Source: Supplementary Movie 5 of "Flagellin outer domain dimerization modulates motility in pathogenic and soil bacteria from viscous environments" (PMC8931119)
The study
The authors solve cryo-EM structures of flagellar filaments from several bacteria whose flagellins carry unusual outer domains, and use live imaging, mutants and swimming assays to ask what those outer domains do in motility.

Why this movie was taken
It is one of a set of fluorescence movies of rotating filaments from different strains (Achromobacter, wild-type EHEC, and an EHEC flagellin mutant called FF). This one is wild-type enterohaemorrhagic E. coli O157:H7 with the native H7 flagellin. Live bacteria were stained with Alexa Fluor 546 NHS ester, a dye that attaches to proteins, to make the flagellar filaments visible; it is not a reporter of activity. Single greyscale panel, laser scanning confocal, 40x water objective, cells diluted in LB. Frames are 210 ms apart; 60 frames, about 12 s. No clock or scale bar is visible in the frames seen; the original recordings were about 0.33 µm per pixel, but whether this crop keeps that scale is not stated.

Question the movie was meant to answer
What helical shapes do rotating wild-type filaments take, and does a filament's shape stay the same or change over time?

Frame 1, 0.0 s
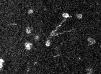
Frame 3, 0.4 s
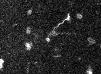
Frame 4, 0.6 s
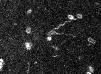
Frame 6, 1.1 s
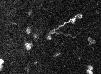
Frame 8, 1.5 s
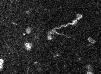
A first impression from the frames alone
The assembly pivots about a point out along the filaments, with the body moving sideways. Seen: while the long filament turns by roughly 230 degrees in one sense, the cell body travels along an arc and the filament keeps pointing toward the inside of that arc: body low and left at 0.0 s, at the top near 6 s, on the right by 12 s. The pivot therefore seems to lie ahead of the body, within roughly the inner third of the filament, and may drift. Established: a body tethered by its pole would stay at the pivot, and a cell swimming in circles would lie roughly along the tangent of its path. Inference: this fits neither simple case. Opposite sideways wall drag on counter-turning body and filaments, with little net thrust, could spin the assembly almost in place; sticking partway along a filament is another option.

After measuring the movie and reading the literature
Cell turns about one small stuck spot
One fluorescent E. coli cell slowly turns, like a clock hand, around a fixed spot at the edge of its body, probably because it is stuck to the glass there, and one mutant cell in a sister movie does the same much faster.

What could not be tested comes first: there are no motor-off cells, no heights above the glass and no second wild-type cell turning in place. Contact with the glass and the drive are inferred.

Seen, in one wild-type cell: the long filament turns 234 degrees clockwise on screen in 12 s, with 48 of 59 steps in that sense, while stuck cells hardly move. Registration gives one pivot, rms 1.45 px, against 4.3 px for the bright body end and 17.7 px for the tip.

The first reader's description needs two corrections. The bright 'body' of the first ten frames appears to be another object, so the cell's true arc is only about 5.6 px in radius. And the pivot is not on the long filament: it lies 4.2 px to its side (block bootstrap 3.7-4.6), at the body edge near the dim second filament's base.

A fixed pivot alone does not prove a tether, because a free cell circling tightly also has one. Position over time helps: the pivot's mean squared displacement is 5.1 px2 at 20 frames, where free diffusion at an assumed 0.1 um2/s would give 15.7; at 5 frames the two barely differ (3.1 against 3.9). Separate 20-frame fits also scatter, one reaching 7.5 px off axis. The lasting bright spot at the pivot is partly expected from geometry. The wild-type case is therefore good but not closed.

The one FF cell in Movie 6 is stronger. It turns 809 degrees, 33 of 33 steps one way, about a point fixed to 0.73 px. Before spinning, a bead on its second filament sits within 1.5 px of that point in 25 of 25 frames, while the body swings about 70 degrees round it at a constant 6.2 px. The attachment thus came before the spin and lies off the body. Two cells without a fixed pivot by eye, one in Movie 1 and one in Movie 3, move away freely.

Best reading: both cells that turn in place (2 of 2) are held at one point. For the FF cell this is very probably the inner second filament; for the wild-type cell the filament base (about 0.6) and the body edge (about 0.25) remain open. No claim is made about other cells or strains.

The source paper uses these movies for waveforms only. Tethered rotation is long established; the nearest opened paper is PMC10381017. What remains is a caution: these two filament recordings probably come from held cells, not free swimmers.

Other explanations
1. Untethered spinning or tight circling by wall drag: about 0.10 for WT, 0.02 for FF. For: a free cell circling tightly also has an off-axis fixed point, so a fixed pivot alone does not exclude it; one-sense turning. Against: position held over 12 s at long lags; pivot near the second filament's base; FF bead before spinning.
2. Stuck partway along the long filament: about 0.02. Against: pivot 4.2 px off its axis, block bootstrap 3.7-4.6.
3. Body-edge or adhesin attachment, turned by free filaments: about 0.25 for WT, 0.08 for FF. For: pivot at the edge of the body blob, 0.59 of peak brightness overall. Against in FF: the bead is on the filament, 6.2 px from the body blob. WT data cannot separate this from a filament-base tether.
4. Stage drift or repeated frames: below 0.01.
5. Passive Brownian turning of a tethered cell: low for WT (48 of 59 steps one way, 11 not), excluded for FF (33 of 33).

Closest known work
Nearest opened: PMC10381017 (passages), E. coli tethering assay using anti-FliC antibody, described there as used extensively. Same: a cell held by a flagellum turns about the attachment. Differs: deliberate tether. Left as new: only that one WT and one FF cell in this movie set appear accidentally tethered, with a labelled free filament in view.
PMC6855561 (opened, passages): P. aeruginosa keeps spinning when attached by its flagellum; different species, single flagellum.
PMC8755817 (opened, passages): reports Ipina et al., O157:H7 circling near glass with transient adhesion; tracks, not a pivot on a labelled filament.
PMC7157525 (opened, passages): flagellar mechanosensing in pathogenic E. coli; no matching passage found.
PMC4438609 (not opened): wall-directed circling, basis of rival 1.
PMC7494831, PMC7660914 (not opened): EHEC flagella as adhesins.

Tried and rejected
Axis intersections without sideways offset gave pivots 16-22 px (medians) from the tip; replaced by 2D registration. Bright blob as the cell body in frames 1-10 rejected. Fixed-spot test is not diagnostic alone: co-moving pivot 0.55, long-filament control 0.80, mirrored point 0.02. Frame bootstrap ignored autocorrelation; replaced by block bootstrap. Adding 1 px and 3 deg of registration jitter moved the pivot by only 0.2-0.3 px (sd). Registration began from hand-placed filament ends. Literature searches found no labelled-filament pivot match.

